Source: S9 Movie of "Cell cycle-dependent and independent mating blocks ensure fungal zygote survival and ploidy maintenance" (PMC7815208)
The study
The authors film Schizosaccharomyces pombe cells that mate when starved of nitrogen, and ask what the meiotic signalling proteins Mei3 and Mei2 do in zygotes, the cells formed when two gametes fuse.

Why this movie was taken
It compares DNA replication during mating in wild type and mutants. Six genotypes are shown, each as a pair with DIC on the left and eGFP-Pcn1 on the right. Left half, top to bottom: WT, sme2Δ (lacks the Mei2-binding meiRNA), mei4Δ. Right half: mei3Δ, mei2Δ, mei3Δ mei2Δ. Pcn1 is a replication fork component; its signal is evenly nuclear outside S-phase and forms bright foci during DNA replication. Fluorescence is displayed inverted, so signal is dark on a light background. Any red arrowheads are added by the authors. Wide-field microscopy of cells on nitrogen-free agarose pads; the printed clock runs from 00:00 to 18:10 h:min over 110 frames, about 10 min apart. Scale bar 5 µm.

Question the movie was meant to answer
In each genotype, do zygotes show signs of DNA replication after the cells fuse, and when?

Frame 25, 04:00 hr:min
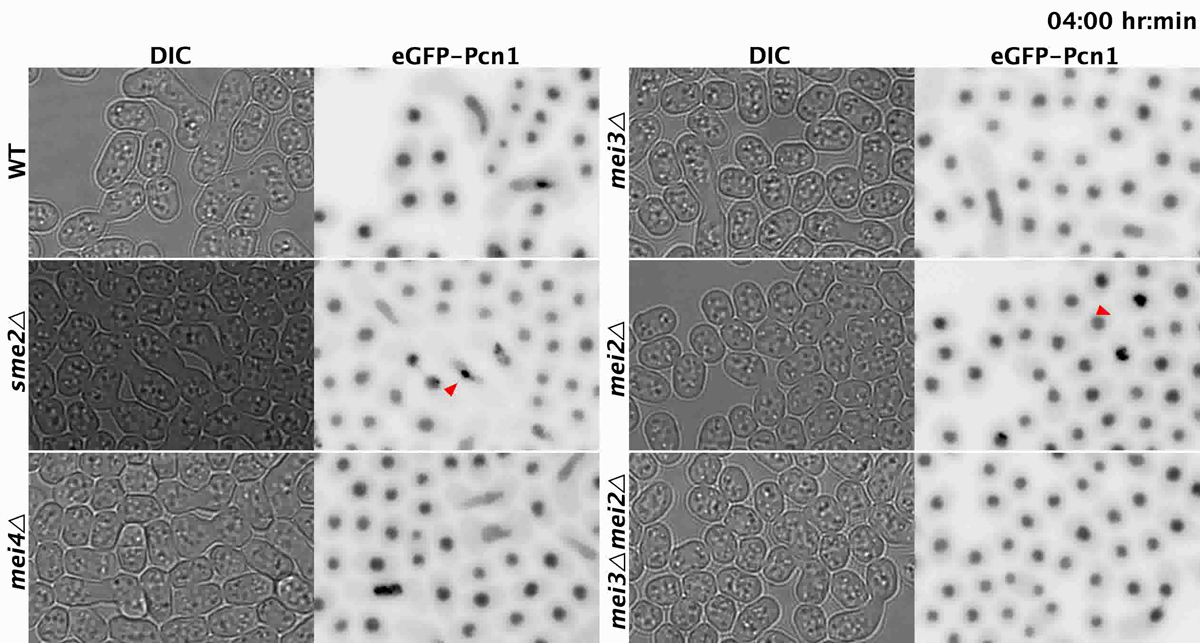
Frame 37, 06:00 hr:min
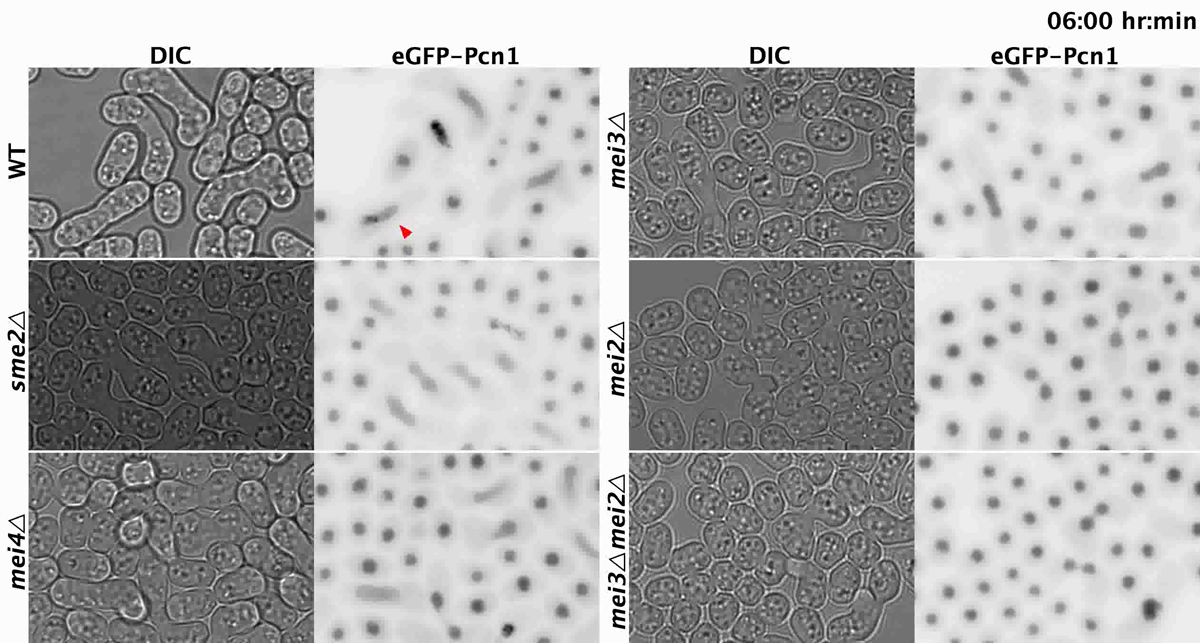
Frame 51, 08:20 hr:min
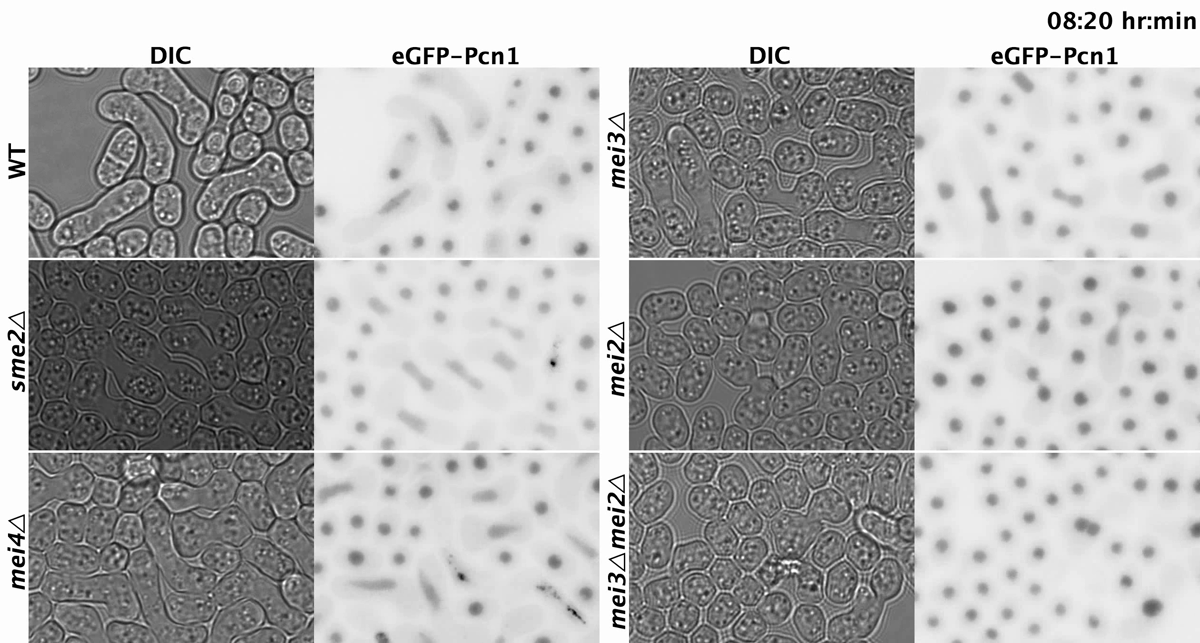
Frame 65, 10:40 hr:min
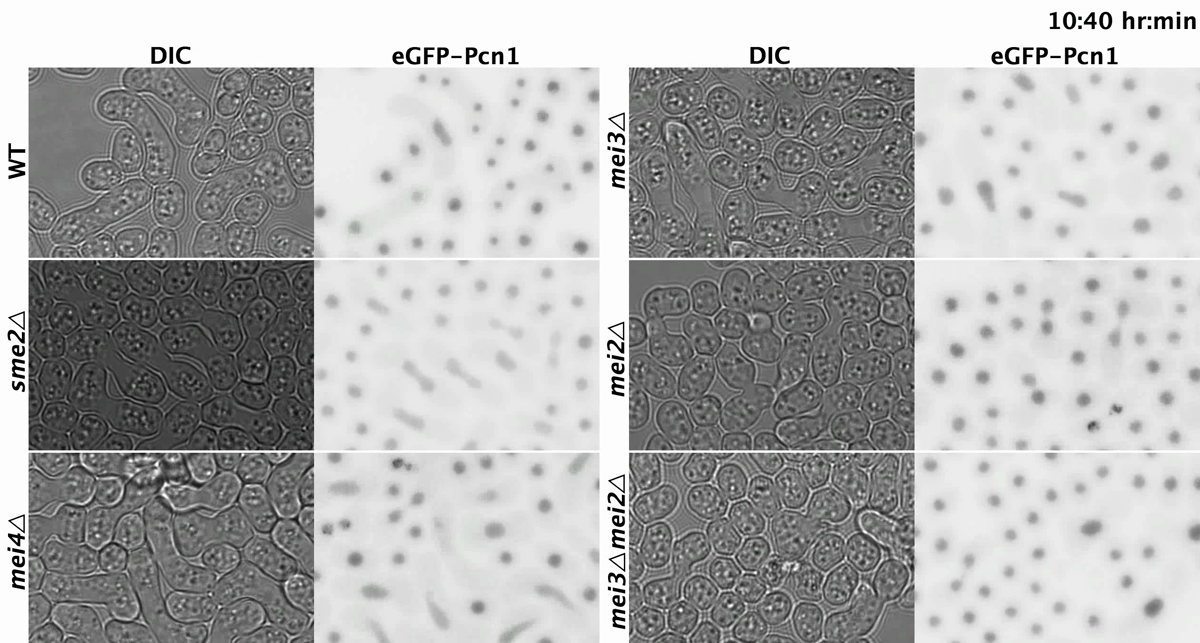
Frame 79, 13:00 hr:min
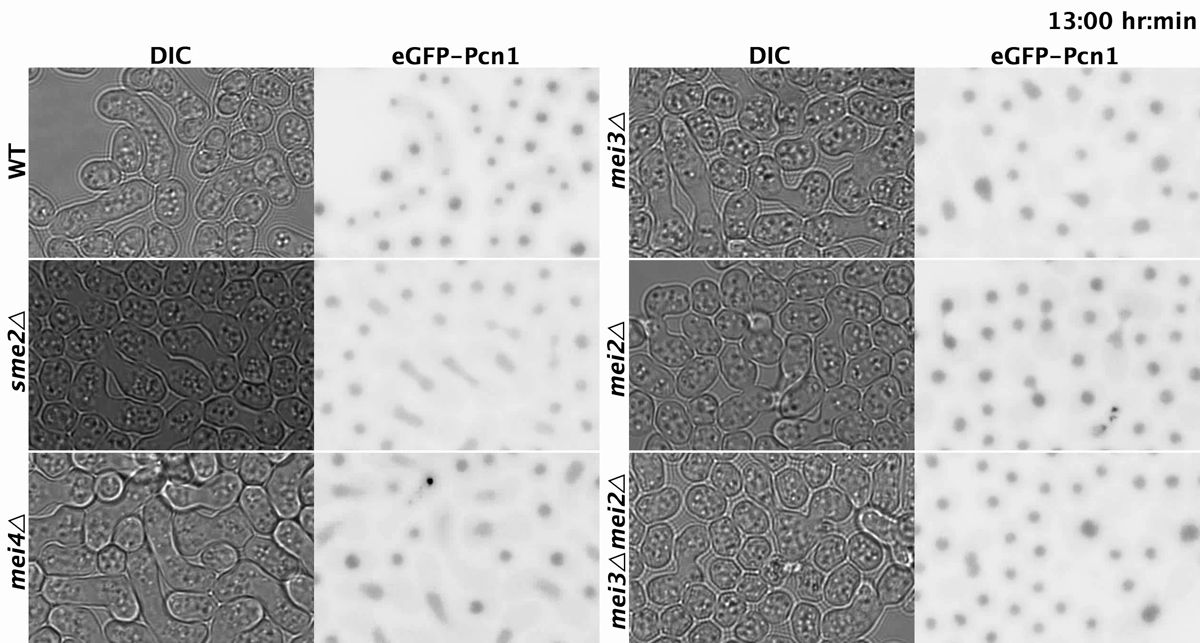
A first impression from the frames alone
Two mei2Δ zygotes replicate, while no mei3Δ or double-mutant zygote does. Seen: two mei2Δ pairs form synchronous, intense Pcn1 clumps (03:50 to about 05:20, and 10:40 to about 13:30). DIC shows an open neck in both, in the second already before the foci. mei3Δ zygotes stay even, the first for 1050 min, and double-mutant zygotes show no foci. Known: the textbook route is linear, with Mei3 inhibiting Pat1, which frees Mei2 to drive premeiotic S-phase. Inference: Mei3 also pushes zygotes out of G1 by a route that bypasses Mei2, perhaps through other Pat1 targets or G1/S cyclin control. Without Mei3 this route is silent even though karyogamy is complete.

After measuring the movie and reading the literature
Mei3 triggers DNA copying without its partner Mei2
In this movie two of about five fused yeast cells lacking Mei2 still show DNA-copying signals, whereas none of about eight lacking Mei3 and none of about six lacking both does, which is the conclusion the authors themselves published with far larger numbers.

This movie has no DNA stain and no fusion marker, so on its own it shows replication signs, not genome doubling, and in few cells.

When two starved fission yeast cells fuse, the zygote leaves G1 and copies its DNA before meiosis. In the textbook order Mei3 inhibits the kinase Pat1, which frees Mei2, and Mei2 starts replication. The first reader noticed zygotes without Mei2 that replicate, while none without Mei3 does.

That is what the pixels show. About two of five mei2Δ zygotes in the field form foci, none of about eight mei3Δ zygotes and none of about six double mutants. The marked pair lights up in both nuclei from frame 24 to 34, an unmarked pair from 65 to 82. With a safety margin around the arrowhead, the only lasting foci tracks in that field are these two pairs, and the mei3Δ and double-mutant fields have no nucleus above threshold in 1,867 and 2,292 nucleus-frames, while the three positive genotypes have 22, 66 and 76.

Several results went the other way and limit the claim. Most mei2Δ zygotes here stay even. The first pair's neck is unclear in DIC when foci begin, though foci later bridge both nuclei. Nuclear fusion is slow in mei3Δ zygotes, so the reader's remark that it is complete is too strong. In S11 one double-mutant zygote scored high for two frames; both nuclei had shrunk with their total signal nearly unchanged, next to a lysing cell, and then recovered, which is compaction rather than replication.

The interpretation is right at its core: replication in mei2Δ needs Mei3. The route cannot be seen here. The paper's flow cytometry shows pat1Δ mei2Δ zygotes at 4C and the triple mutant with mei3Δ at 2C, which argues against other Pat1 targets. Forced Puc1 restores foci in about 15%, compatible with cyclin-CDK control, which the authors propose without proof. Mei3 is dispensable, with a delay, once Mei2 is freely active.

Everything flagged is already in the source paper: the S9 legend and text, Fig 3, S3 Fig, Fig 4 for diploids, Fig 6 and S5 Fig. The nearest other paper I opened states the older view that mei2Δ arrests before S-phase.

One lead is left: foci lasted 160 min or more in four of five Mei2-less zygotes, against at most 120 min in sme2Δ and mei4Δ. Recordings differ and the sample is tiny, so I give it one chance in four.

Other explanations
1) Mei3 acts through Pat1 targets other than Mei2: about 3%. For: Mei3 is a known Pat1 inhibitor. Against: pat1Δ mei2Δ replicates and removing mei3 as well blocks it.
2) The mei2Δ pairs were unfused gametes: about 2%. For: pair 1's neck is unclear at onset. Against: bridging foci, pair 2's open neck before onset, zygote-gated 4C peak.
3) S-phase missed in mei3Δ or double mutants: about 2%. Against: mei2Δ foci last 100-200 min versus 10 min sampling; 2C at 24 h. For: in S11 one double-mutant zygote scores 4.3 at frames 66-67.  Inspection shows both nuclei shrinking with cytoplasmic retraction beside a lysing neighbour and recovering by frame 68; nuclear half-maximum area falls 338 to 123 px while total signal is about unchanged (19,498 to 18,584), so compaction rather than replication.
4) Arrowhead, border or focus artefact: about 1%. The arrowhead was tested and excluded; pair 2 has none.

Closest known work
PMC7815208 (source, opened): same result, same movie, larger n, DNA content and pat1Δ epistasis; nothing in the flagged claim is left as new.
PMC6170507 (opened in passages): states the older view that mei2Δ is blocked before premeiotic S-phase; differs from the replicating mei2Δ zygotes here, and does not address Mei3.
PMC5760542 and PMC7828282: seen only as search abstracts, not opened; meiotic-entry model, and Pef1 in premeiotic replication.

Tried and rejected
Per-panel maxima were dominated by panel edges. A loose threshold picked up gamete texture in all genotypes. High scores in mei3Δ and double fields were panel borders. Red arrowhead as a cause: removed in a check, result unchanged. Five S11 control hits above 1.6: three are early hits at the panel's lower part, one is two adjacent round nuclei, one is nuclear compaction. Other Pat1 targets: against pat1Δ data.

